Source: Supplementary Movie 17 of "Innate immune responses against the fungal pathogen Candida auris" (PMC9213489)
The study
The authors compare how innate immune cells, including macrophages and neutrophils from mice and humans, respond to two fungi, Candida auris (strain BJCA001) and Candida albicans (strain SC5314), in culture and in infected mice.

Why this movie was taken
It is one of a set of live recordings of yeast mixed with phagocytes. Neutrophils isolated from the blood of healthy volunteers were put in a chamber with live yeast, added in equal numbers just before imaging. The file's description says the yeast is C. auris; a matching movie uses C. albicans. The species is unsure, because the fungal cells in this file do not clearly fit the description and the two files may have been swapped. Single greyscale panel, apparently transmitted light, with no fluorescent marker; no label marks the cell types. One image per minute; the printed clock (hours:minutes) runs from 00:00 to 00:59. Scale bar 10 µm.

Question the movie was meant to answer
How do human neutrophils and the yeast behave towards each other during the first hour together?

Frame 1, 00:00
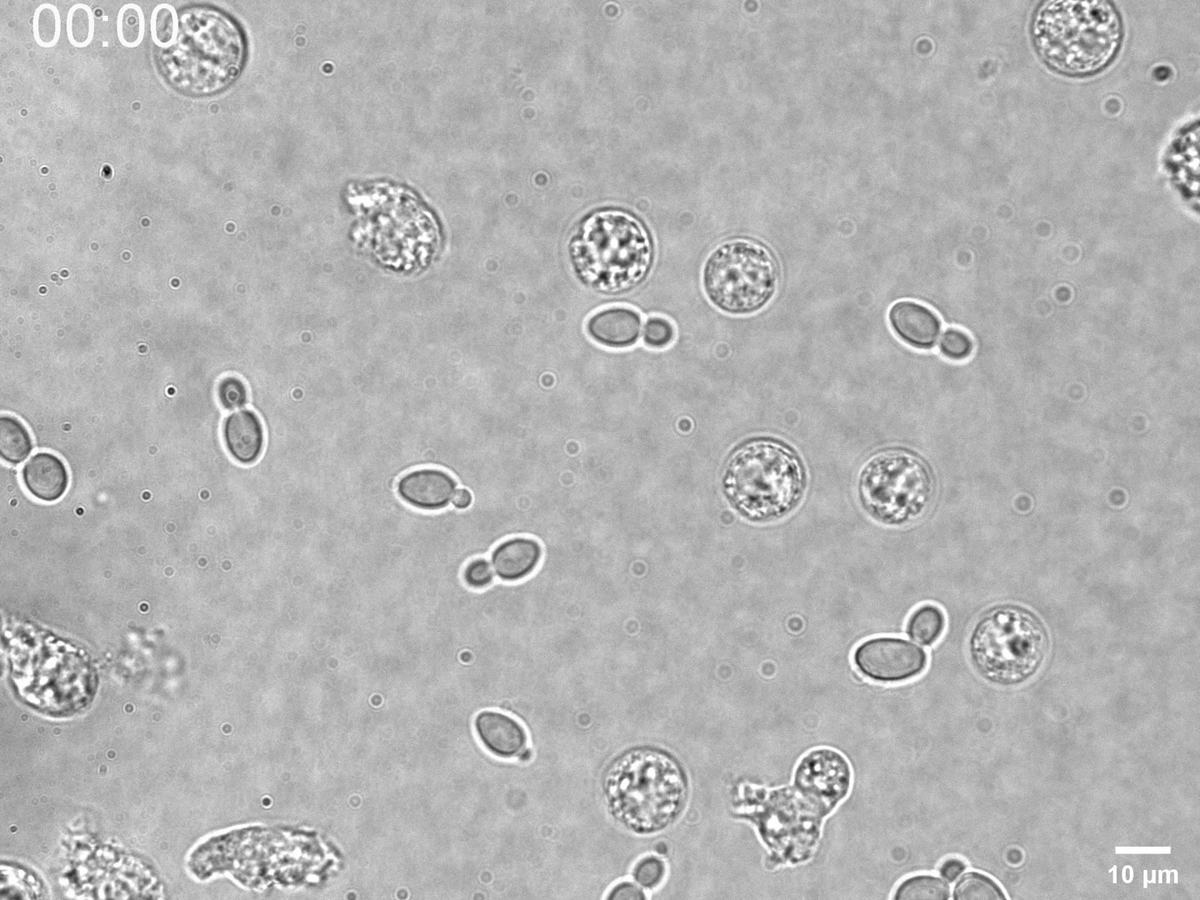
Human neutrophils and live budding yeast have just been mixed, and the frame catches them before most have met. The neutrophils are the larger, granule-packed cells. From other work, they sense complement fragments and other chemoattractants, polarise by pushing out an actin-rich front while myosin contracts the rear, and bind fungal wall through receptors such as CR3 and Dectin-1. They then engulf the yeast and attack it with oxidants and granule proteins. The yeast can resist by hiding wall β-glucan under mannan or, in *C. albicans*, by sprouting germ tubes. The test is whether neutrophils find, hold and engulf this yeast within an hour.

Many neutrophils are still round and unpolarised, even those lying within a few micrometres of yeast, so proximity alone has not yet triggered a response. Others, mainly on the left, are already elongated or ruffled, which suggests adhesion and crawling; one irregular cell near the bottom touches a smaller, rounded granular body of uncertain identity. No yeast is clearly inside a neutrophil. The yeasts carry buds from tiny to nearly mother-sized, so they were probably growing asynchronously, and none has a germ tube. Their large, oval mother cells, roughly 10 µm long, fit *C. albicans* better than the typically smaller *C. auris*, but do not settle the species.

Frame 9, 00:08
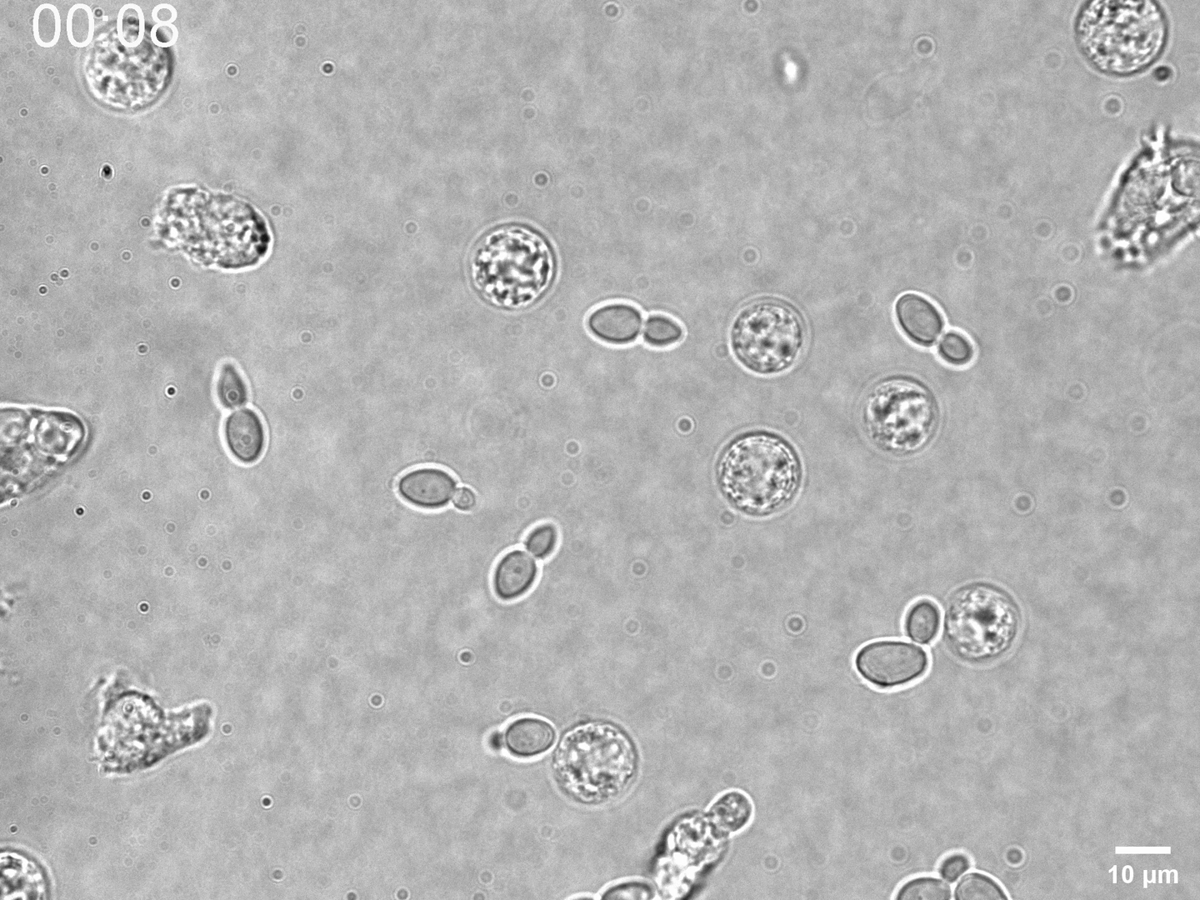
The first capture is under way: at the left edge, a neutrophil has caught a budding pair and probably engulfed it. It reached the yeasts at about 00:03, its edge was spreading around them by 00:05, and by 00:06 they lay within the tapered cell without their bright halos, showing from 00:07 as rounded outlines. Actin-driven cup closure after receptor binding would fit that pace, although the cell is cut off by the field edge.

Elsewhere, contact is not enough. Two round neutrophils now abut yeasts without forming a visible cup, so they are probably not yet primed or adherent; their displacement may be passive drift. The polarised cells keep extending and retracting lobes, and the upper-left one crawled about 35 µm without meeting yeast. The granular knob at the bottom came and went, so it may be that neutrophil's own protrusion.

Free yeasts are still growing. Two buds have lengthened and become pointed, suggesting growth focused at the tip, perhaps early filamentation, which favours *C. albicans*.

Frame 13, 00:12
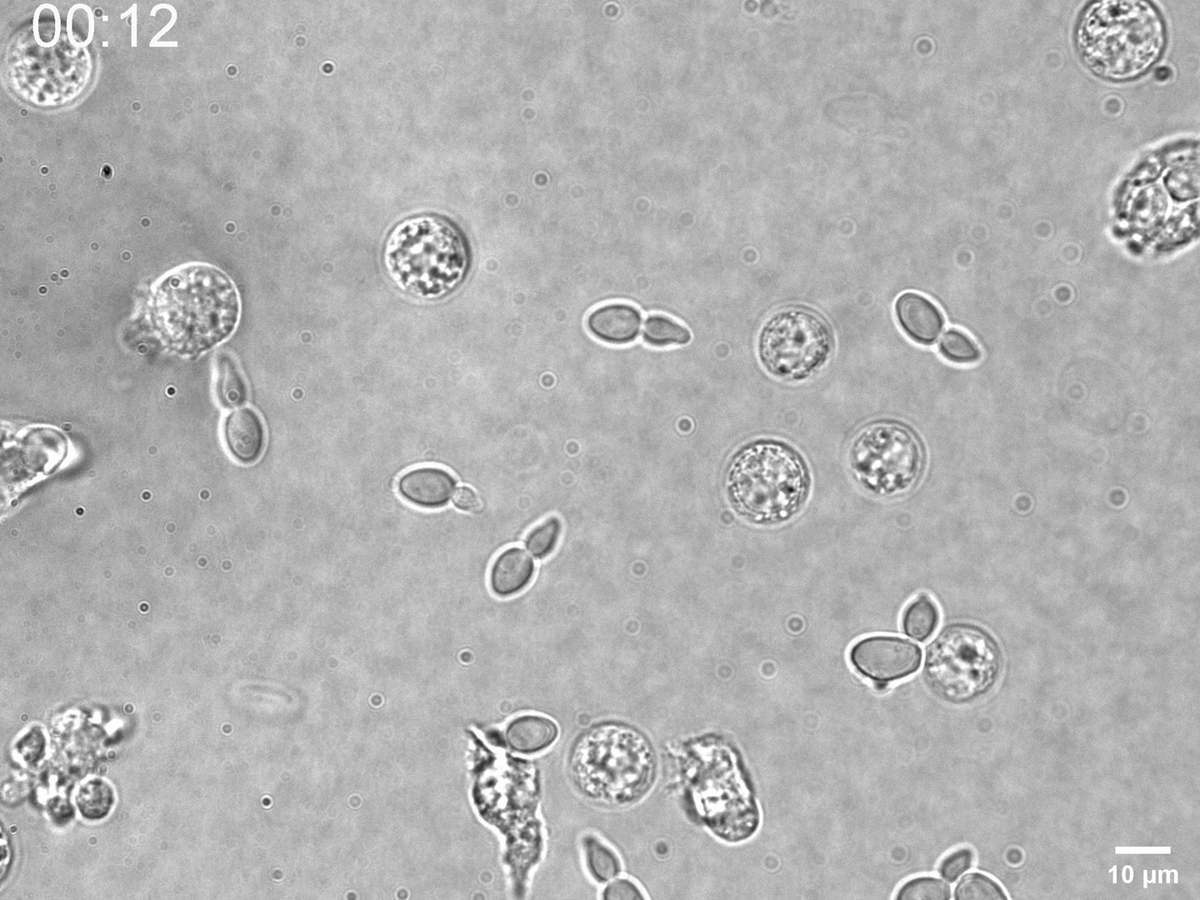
Motile neutrophils are now finding yeast. The upper-left cell turned and crawled about 15 µm toward a budding pair, with fine projections pointing at the bud by 00:10, then met its tip at 00:11-00:12. This looks like chemotaxis, though chance is possible. No cup has formed: the cell rounded up and its ruffling moved to the far side, so contact has not yet become engulfment. Another neutrophil entered from the bottom edge and within about a minute reached a yeast's small bud with its leading edge. The round neutrophil previously beside that yeast has drifted off, supporting weak or no adhesion.

The lower-left neutrophil stretched, then produced several rounded bodies around a granular core without visible yeast contact. These are probably blebs, from cortical contraction or early cell death.

Free yeasts are still growing, and more buds have become tapered and pointed. This strengthens the case for polarised, filament-like growth and *C. albicans*, without proving it.

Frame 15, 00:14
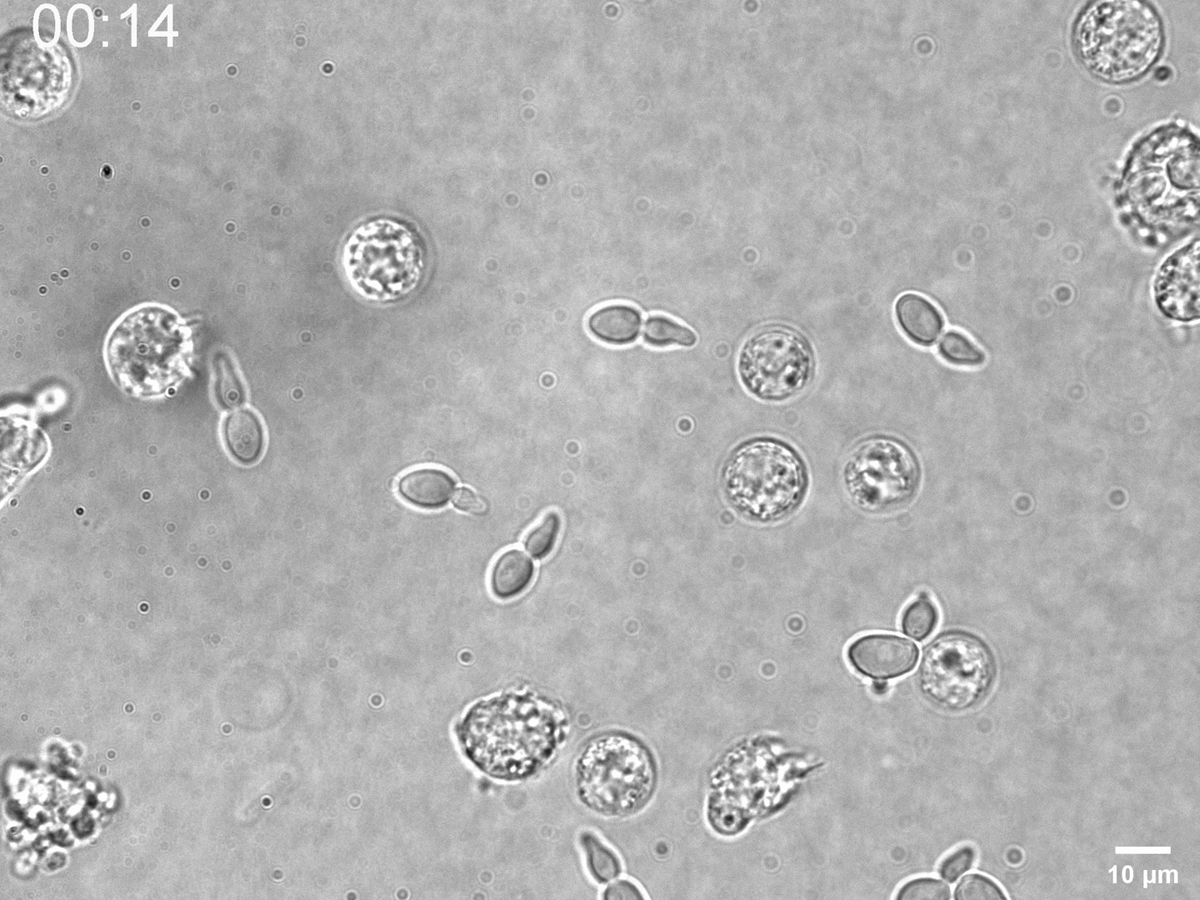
A second capture appears to be completing. The neutrophil that entered from the bottom still had its yeast at its edge at 00:13, with the yeast's bright outline intact. By 00:14 the cell had pulled in its long tail, rounded up over that spot, and the free yeast was gone. Rapid cup closure, with myosin retracting the rear, would explain this. The granules hide any phagosome, however, so the neutrophil might only be covering the yeast.

The upper-left neutrophil instead lost its catch. It separated from the bud tip by 00:13, its ruffles facing away, then by 00:14 put out fine projections on the yeast-facing side. Its earlier contact was therefore too weak to hold, but actin assembly has repolarised, perhaps toward a persisting fungal cue. The round neutrophil beside the budding pair at lower right still forms no cup.

At the left edge, a small bright body came into view beside the first catch at 00:12-00:13 and by 00:14 sits on a short neck against the host cell. It could be a bud left outside or a bleb. The lower-left neutrophil now carries many small, rounded bodies, consistent with continued blebbing and favouring damage or death over crawling. Several free buds have lengthened slightly.

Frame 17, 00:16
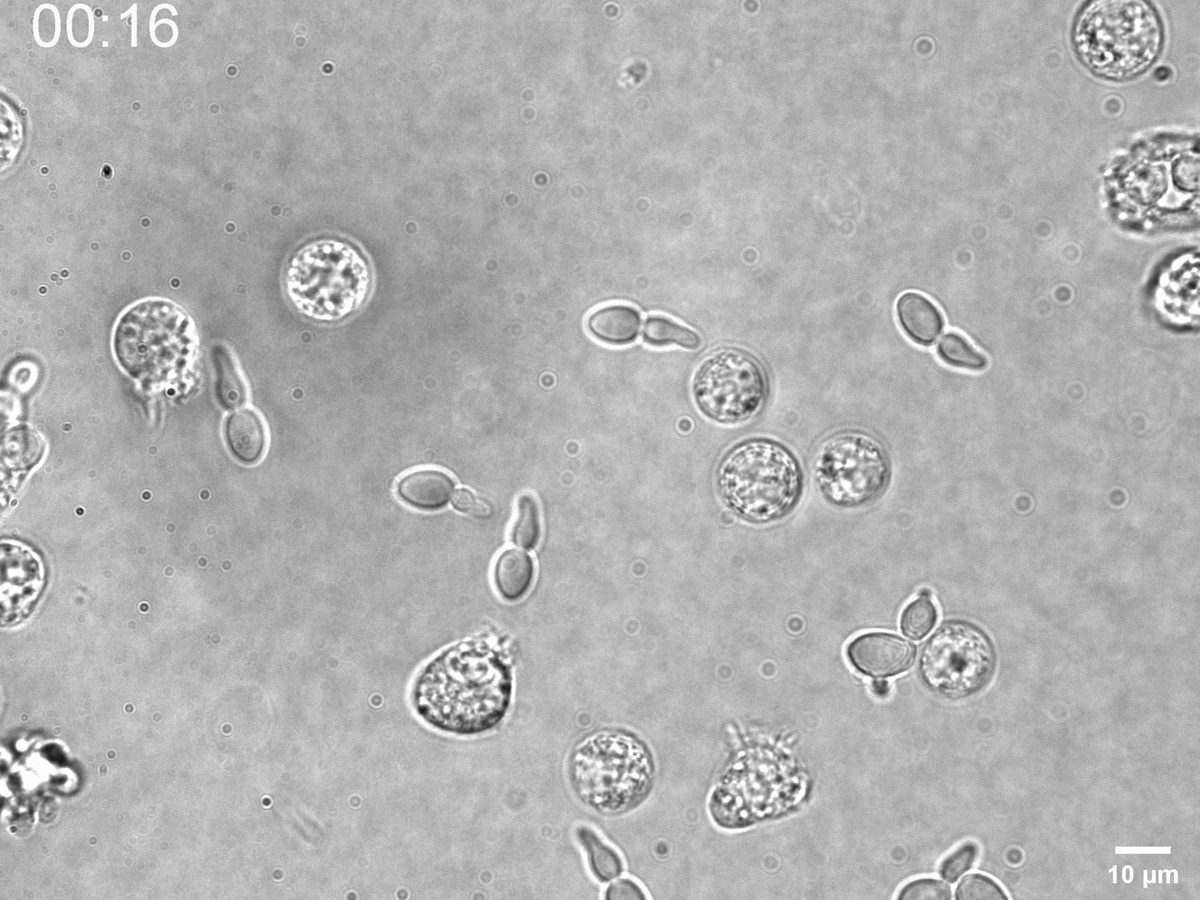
The searching neutrophils are repeatedly rebuilding their front, so they explore quickly but do not always hold a target. The upper-left neutrophil withdrew its yeast-facing projections and rounded up by 00:15, then put out new ones on its lower side by 00:16, beside the bud but without a cup. Actin assembly there is probably short-lived, which weakens the idea of steady guidance by a fungal cue.

The bottom neutrophil that seemed to take up a yeast crawled about 12 µm up and away, leaving no yeast behind, which supports engulfment. Its ruffles now face another budding pair, so it may still be able to hunt. At the right edge, a ruffled neutrophil holds two smooth, rounded outlines, already partly visible at 00:14; these are probably swallowed yeast, though vacuoles are possible.

At the left edge, the small body is now seen to join a bright-rimmed oval by a neck, as a bud joins its mother. One yeast there is therefore probably still partly outside the host, while the outline below it stays within the host's margin.

Round neutrophils shift without protrusions, consistent with passive drift; one now lies close to a bud tip without responding. The blebbing cell shows no recovery.

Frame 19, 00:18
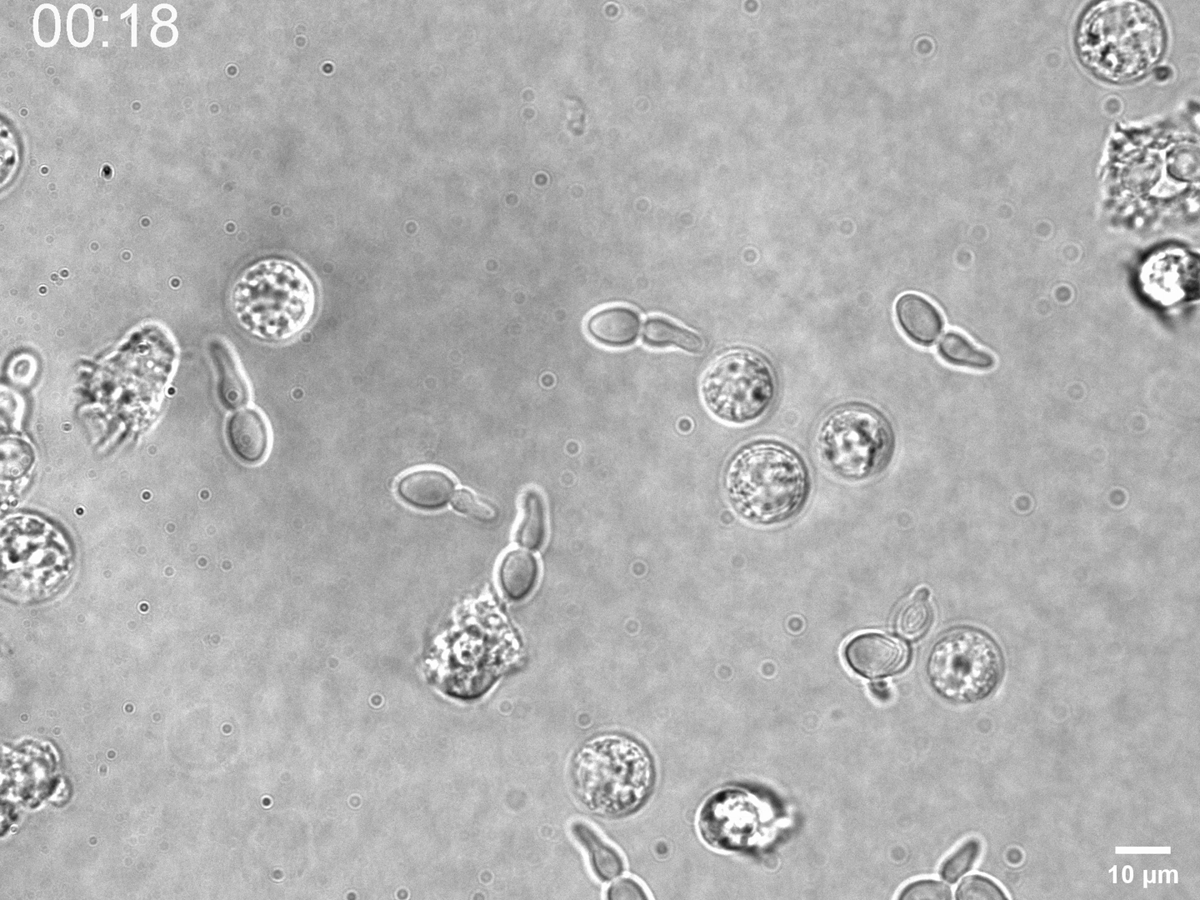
The bottom neutrophil that seemed to have swallowed a yeast has now reached its next target. It advanced about 7 µm and by 00:18 had drawn a narrow protrusion against the mother cell of the budding pair its ruffles had faced. This favours a still-working hunter: one probable meal has not shut down actin assembly. The yeast's bright outline remains intact, so this is contact without a visible cup. A rounded outline inside the neutrophil may be a phagosome, but a vacuole or nuclear lobe could look similar.

The upper-left neutrophil has turned its ruffles away from its bud and moved off, further weakening the idea of sustained guidance. Another ruffled neutrophil near the bottom narrowed, then became compact and highly refractile within two minutes, without touching yeast. Strong myosin contraction with partial detachment is likely, though early injury is possible.

A round neutrophil drifted about 11 µm toward the upper-left bud without polarising. Several buds lengthened slightly.

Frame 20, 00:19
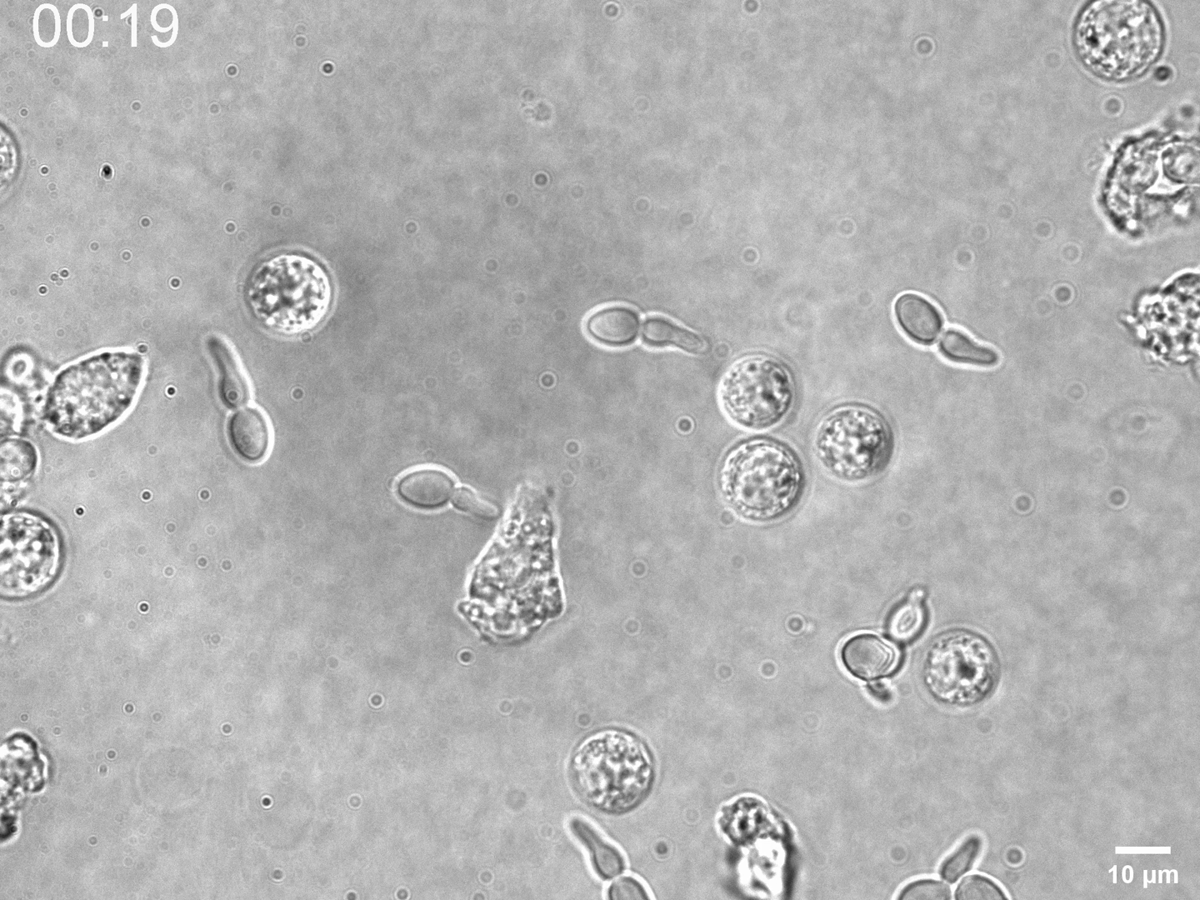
The bottom neutrophil has probably made its second capture, very fast. Within one minute it advanced about 15 µm over the budding pair it had only touched, and mother and bud no longer show as a free, bright-edged yeast. The cell is now a wedge about 28 µm long, its narrow, thin end lying where the bud was. Actin-driven membrane advancing along bound wall would explain this shape, though granules hide the yeast, so a sealed phagosome is unproven. Its flank now touches the neighbouring pair's bud tip, without a cup.

The upper-left neutrophil has lost its ruffles and become a smooth spindle, its far end against the cell cluster at the left edge, away from its former target.

The compact, refractile neutrophil near the bottom now has a granular lobe, and a similar one at the right edge has spread with fine projections. Such rounding therefore seems reversible, favouring contraction over injury. Round neutrophils remain unresponsive.

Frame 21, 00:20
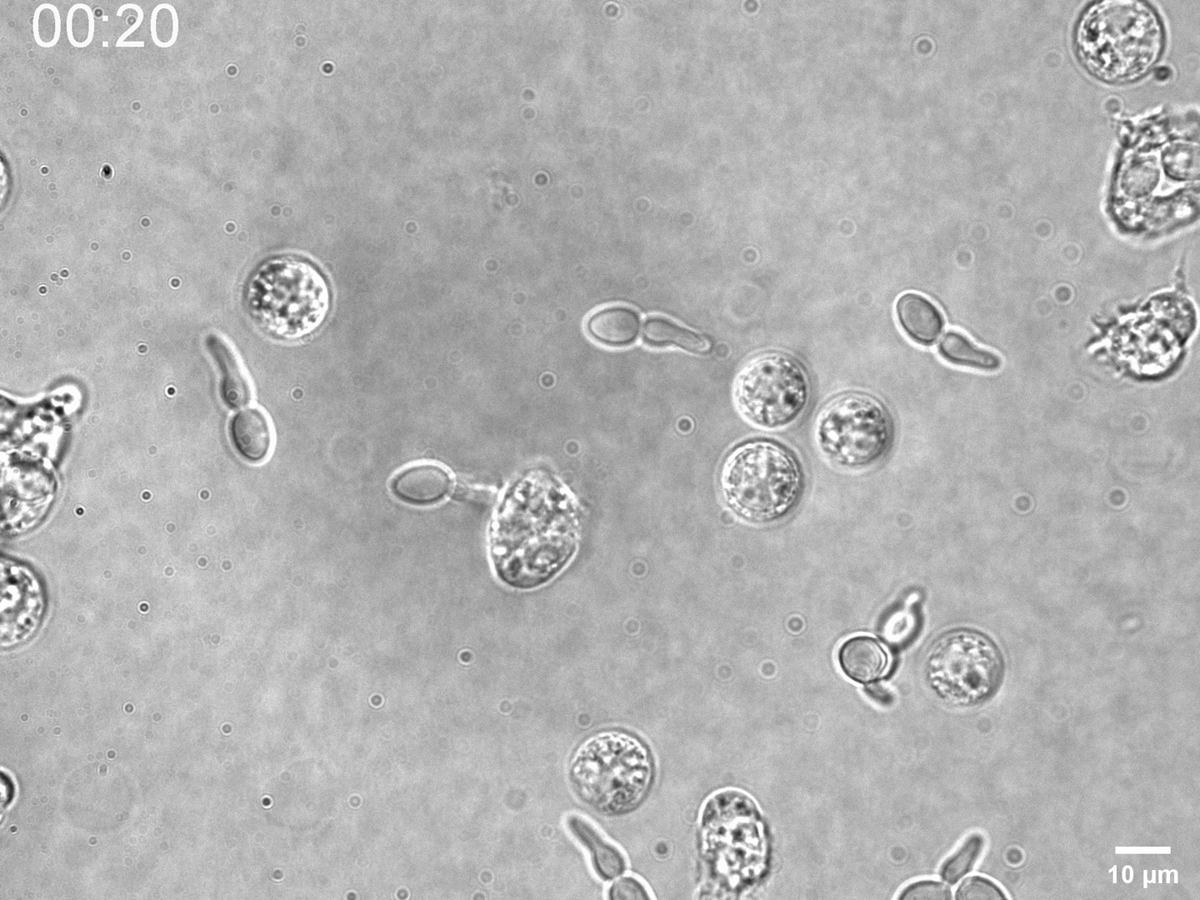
The bottom neutrophil has shifted from reaching to contracting. Its broad end pulled in by about 10 µm and the wedge became a compact oval, probably as myosin tightened the cortex and drew up the rear. No yeast emerged from the area it vacated, which supports the second capture. It also now seems to grip the neighbouring bud: the bud swung with the cell and stays joined to it, looking thin and pale. The neutrophil may be pulling or partly covering this bud, though tilt or focus could also thin it; the mother remains outside.

The upper-left neutrophil has drawn into the left-edge cluster. Its granules now lie around the neck of the small, bright bud there, which was present before it arrived, and above the yeast outline already held. It may be covering the exposed mother of that bud, but uptake is unproven.

Near the bottom, the formerly refractile neutrophil has become a granular oval, confirming that its contraction was reversible. At the right edge, the rounded outlines stay within their reshaping neutrophil, favouring swallowed yeast. The blebbing cell has mostly left view, so its fate is unclear.

